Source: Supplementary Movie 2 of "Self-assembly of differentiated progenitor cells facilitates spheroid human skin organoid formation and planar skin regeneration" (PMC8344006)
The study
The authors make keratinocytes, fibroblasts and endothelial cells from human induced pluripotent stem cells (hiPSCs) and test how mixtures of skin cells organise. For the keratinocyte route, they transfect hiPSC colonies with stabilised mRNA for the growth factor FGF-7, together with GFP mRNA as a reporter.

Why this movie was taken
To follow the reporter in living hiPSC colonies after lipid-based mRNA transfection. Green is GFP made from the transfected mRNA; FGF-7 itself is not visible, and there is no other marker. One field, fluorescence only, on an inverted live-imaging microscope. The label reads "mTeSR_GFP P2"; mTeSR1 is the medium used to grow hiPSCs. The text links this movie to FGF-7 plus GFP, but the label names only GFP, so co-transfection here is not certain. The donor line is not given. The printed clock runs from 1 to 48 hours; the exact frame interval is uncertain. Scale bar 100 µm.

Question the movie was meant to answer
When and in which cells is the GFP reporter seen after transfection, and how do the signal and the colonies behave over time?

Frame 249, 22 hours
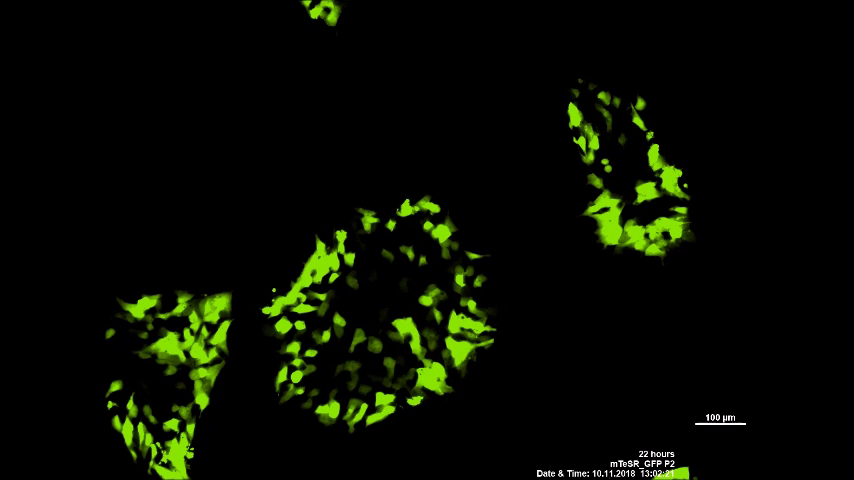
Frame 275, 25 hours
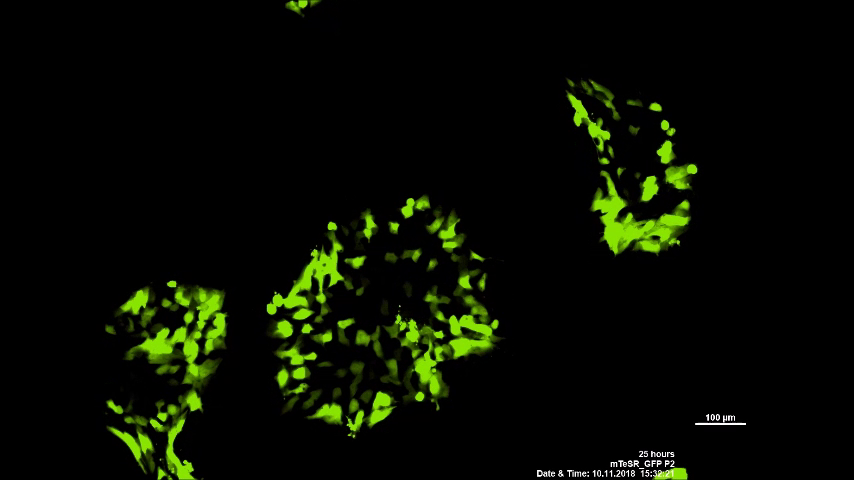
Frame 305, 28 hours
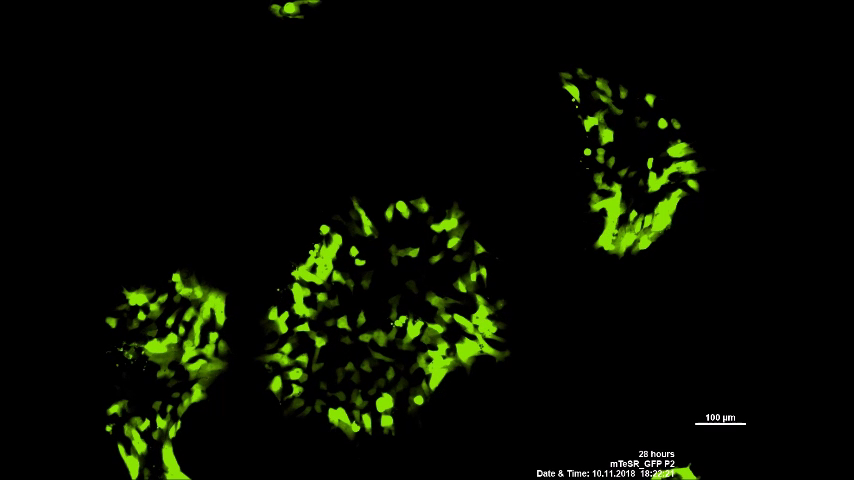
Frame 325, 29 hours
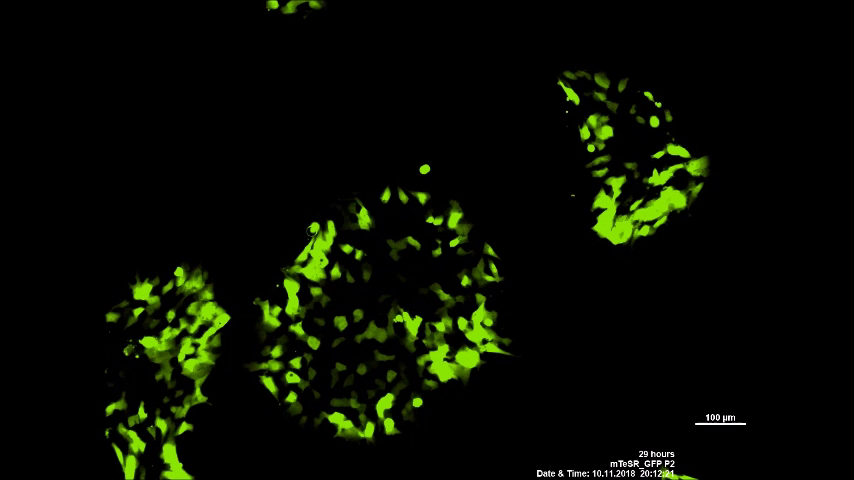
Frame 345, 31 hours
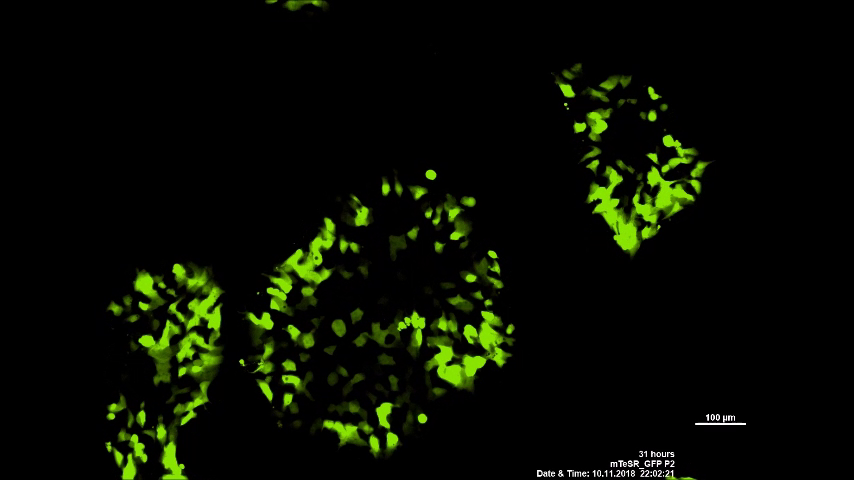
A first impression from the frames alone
Knobbly, bleb-like cells smooth into GFP-filled spheres that can persist for half a day, then vanish abruptly. Seen: a knobbly bright body at the rim at about 22-23 h is replaced at the same place by a smooth sphere at about 24 h. The sphere keeps its GFP and moves outward with the rim until about 36 h, then disappears within roughly an hour. Bodies at the colony top also go from knobbly to smooth, and a late upper-left cell may do the same. Established: apoptotic blebbing usually ends in fragmentation, mitosis is far shorter, and hiPSCs show strong myosin-driven blebbing when they lose contacts. Inference: these cells may follow a separate path of contact loss, contractile blebbing, bleb resorption, a long intact rounded state and sudden membrane failure or release. Knobbly shape alone would then be a poor sign of death.

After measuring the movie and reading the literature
Blebbing stem cells become spheres, later go dark
Six of nine glowing stem cells that we followed after they became knobbly smoothed into one rounded body, and two of these were seen to stay bright for hours and then fade, which fits ordinary programmed cell death ending in a leaky cell, though no death marker was used.

No marker in this movie reports death or membrane leakage, and the other movies cannot test it, so what follows is shape and brightness only.

The reader's main sequence is real. At the lower-right rim of the largest colony an elongated GFP-bright cell contracts within one 10-minute step (frames 243-245), stays knobbly for nearly three hours and smooths into a sphere. One unbroken track joins the two forms: area falls from about 104 to 63 pixels as the outline becomes circular. The sphere lasts about 11.3 hours. Its end is not abrupt: total green drops tenfold over about 1.7 hours and a speckled remnant stays for nearly two hours more.

Nine knobbly bodies were followed by hand, chosen because they were visible. Six of nine became one smooth body. Only two of nine, the main cell and one near (682,247), showed the whole course from knobs through a bright plateau to a graded fade. One of nine left its place, one lost its identity, one vanished abruptly after about seven hours and one faded soon after smoothing. Of the other three, one broke into separate balls, and two ended pressed to neighbours.

A separate survival path is not needed. Blebbing, then a quiet shrunken stage, then late loss of contents is the known order of apoptosis and secondary necrosis; a staging study in medulloblastoma cells describes it, and break-up varies between cells. In human embryonic stem cells, healthy blebbing was seen in the first hour after plating, unlike these attached cells. The plateau suggests a membrane that held GFP for hours, though clipping could hide a slow loss.

Several findings speak against too firm a reading. The second sphere left no remnant, and two touching bodies near (430,174) dimmed together, so floating off is possible there. One cell looked elongated after blebbing, and a sphere of unclear origin became two bodies before dimming. Hence about 70% for apoptosis with late leak in the two complete cases, and no claim about the culture.

The reader's inference that knobbly shape is a poor sign of death is not supported: no followed cell clearly recovered. It is fair that shape does not time membrane failure.

The paper uses the movie for reporter onset and says growth is normal after GFP mRNA; the figures and passages read do not treat these events. What is left is a modest caution: some bodies that have already blebbed stay GFP-bright for hours.

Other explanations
1. Non-apoptotic myosin-driven blebbing after contact loss with a viable rounded state (the reader's idea). For: known in hESC, bright sealed plateau, one smooth elongated phase at 392-395. Against: published dynamic blebbing occurs in the first hour after plating; no followed body clearly returned to a spread cell. About 15%.
2. Regulated lytic death. For: final loss, abrupt in 1 of 9. Against: in the two complete cases loss came about 14 h and about 6 h after collapse, not with it. About 5%.
3. Mitotic arrest or failed mitosis. For: (595,137) becomes two bodies at 332. Against: the main cell blebs and shrinks first and stays single 11 h, while a nearby division takes a few steps. About 4%.
4. Floating off or focus loss as the cause of the fade. Unlikely for the main cell, open for (682,247), (430,174) and (660,120). About 5% for the main cell.
5. Bleaching or display. Field mean green falls only from 11.9 to 10.8 over frames 376-426 while the main sphere falls more than tenfold: too small to explain it. About 1%.
6. Cell swap: excluded for the main cell by the track; possible at the colony top.
7. Uptake by neighbours: open for (722,112) and (350,425).

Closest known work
Nearest: PMC2363987 (opened, passages): in medulloblastoma cells, stage II blebbing, stage III ceased blebbing, shrunken, detached or fragmented. Same order; differs in cell type and trigger, and the passages show no hours-long single-cell fade curve.
PMC6414319 (opened, passages): dynamic and apoptotic blebbing in hESC told apart with caspase and mitochondrial dyes; includes a bleb-round-apoptotic-bleb path. Same cell family; freshly plated cells, no late sphere-and-fade phase in the passages read.
PMC6288192, PMC8720079, PMC12697764 (opened, passages): blebbing then secondary necrosis, with loss of cell contents; other cells and triggers.
PMC4110749 (opened, passages): frequent death in hESC time-lapse; no bleb-to-sphere detail in passages read.
PMC12401683 (abstract only): NINJ1 and apoptotic vesicle rupture.
Left as new: only the timing in two hiPSCs (smooth plateau about 11 h and at least 5 h, then graded loss).

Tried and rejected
Identity swap at the main site: rejected. Abrupt loss: rejected for the main cell and (682,247), but it fits (660,120). Splices or clock errors: repeats only. Automatic rate of spheres: dropped, contaminated. Whitish colour of the remnant: not used, may be video compression. Re-spreading of (477,307) at 251-257: at full rate it leaves the spot. Movie S3 as a comparison: cannot test. Dropped on rechecking: that most cells follow this path, and that no sphere ever divided.

